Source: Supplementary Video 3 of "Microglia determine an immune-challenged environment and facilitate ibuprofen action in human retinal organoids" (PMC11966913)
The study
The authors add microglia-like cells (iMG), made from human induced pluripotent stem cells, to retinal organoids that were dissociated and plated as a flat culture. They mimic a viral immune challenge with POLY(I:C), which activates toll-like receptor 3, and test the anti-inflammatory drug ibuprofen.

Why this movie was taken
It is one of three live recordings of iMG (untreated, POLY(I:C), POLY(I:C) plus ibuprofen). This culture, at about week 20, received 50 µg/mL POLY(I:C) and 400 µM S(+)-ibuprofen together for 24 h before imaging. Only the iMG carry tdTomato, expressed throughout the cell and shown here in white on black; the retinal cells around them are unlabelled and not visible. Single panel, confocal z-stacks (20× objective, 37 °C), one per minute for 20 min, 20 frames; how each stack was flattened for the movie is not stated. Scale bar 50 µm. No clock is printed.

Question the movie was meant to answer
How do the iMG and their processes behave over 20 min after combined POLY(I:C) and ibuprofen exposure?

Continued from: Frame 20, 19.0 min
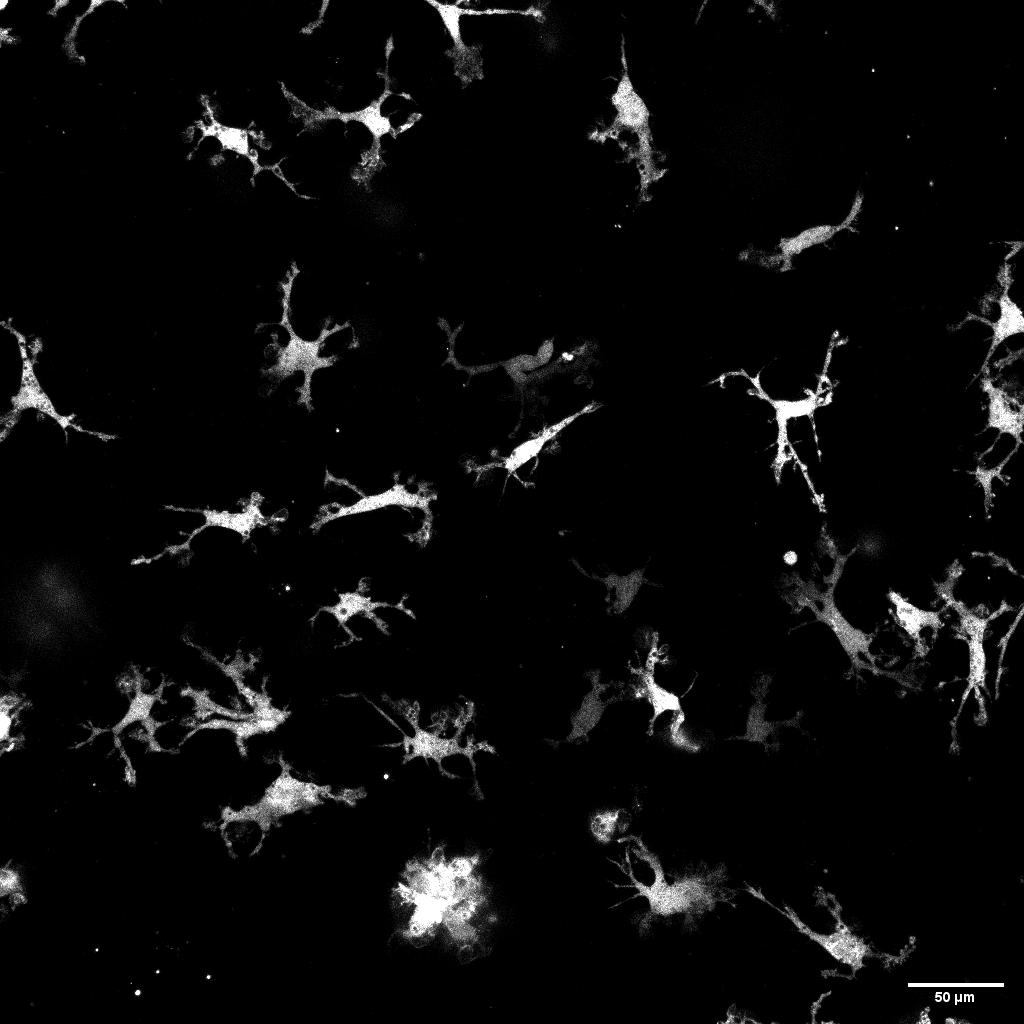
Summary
The iMG work as mobile sensors: actin assembly probably pushes arms and ruffles out, and actomyosin contraction pulls them back, sampling unlabelled retinal cells nearby. At 0 min most cells are branched, with frilly, hole-bearing tips. By 3–6 min arms extend and withdraw side by side, sometimes by about 20 µm within minutes, while most somata barely move. One iMG near the bottom migrates from early on, its soma advancing roughly 40 µm by 15 min before it pauses and raises a new front arm. Around 9 min other cells repolarise, and an upper-right cell starts to migrate, its soma moving about 25–30 µm by 19 min. From 12 min several cells trade broad sheets for discrete arms, while ruffles persist elsewhere. Some apparent contacts last a few minutes; one central pair holds its arm tips together from about 4 to 13 min, then separates. A round hole in one small cell persists from 15 to 19 min, probably a vacuole or phagosome. The clump includes living, ruffling iMG. At 19 min the cells remain branched and motile, with no general rounding-up.

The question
After 24 h of POLY(I:C) plus ibuprofen, the iMG continuously remodel their processes over 20 min, gaining and losing roughly 18% of their visible area each minute, as fast at the end as at the start. Most keep their somata nearly in place; a few repolarise or migrate. The movie answers this descriptive question clearly: 0 versus 6 min shows rapid remodelling, 0–15 min and 9–19 min show the two migrating cells, and 13 versus 17 min shows arms withdrawing after a long approach. It answers only partly in biological terms. At matched thresholds the untreated and POLY(I:C) companion recordings turn over at about the same rate (17–19% per minute), with wider variation between regions of one field, so one field each shows no effect of either drug on gross turnover. Arm-by-arm tracking in more fields could still find one. Lack of rounding is no evidence that ibuprofen worked, since POLY(I:C) alone can leave microglia bushy (PMC8129154) or elongated (PMC12607375). Flattened stacks hide vertical movement, and uptake, inflammatory signalling and retinal cell responses are invisible.

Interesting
1. Two elongated central iMG keep arm tips within a few micrometres from about 4 to 13 min, part by about 5 µm at 14–15 min, then withdraw to more than 15 µm apart by 16 min. Contact-dependent repulsion has been proposed to space retinal microglia (PMC8608893), but nine minutes together before release argues against instant repulsion, and a nearby dim cell keeps its thread in place. Confidence in the timing is high, in the cause low, from one pair. Test many encounters in 3D with a membrane label against randomised-arm simulations.

2. The bottom migrating iMG advances its soma while its rear tip stays within roughly 20 µm of its start. The tip moves forward until about 9 min, then grows back toward the broad neighbour by 12 min, so the tail is not a simple fixed anchor. Renewed adhesion to that neighbour or to unseen retinal processes is a guess. Test with adhesion markers, laser cutting of the tail and myosin inhibition.

3. A bright rounded body rides on a stalk, shows holes that come and go, is approached by a second arm of the same cell at 9–12 min, and appears separate yet lobed by 18–19 min. It could be a shed cell fragment, a separate living cell or a process carrying vacuoles. Confidence in the shape change is high, in its identity low. Test with nuclear, membrane and lysosomal labels, a fluid-phase dextran and unflattened stacks.

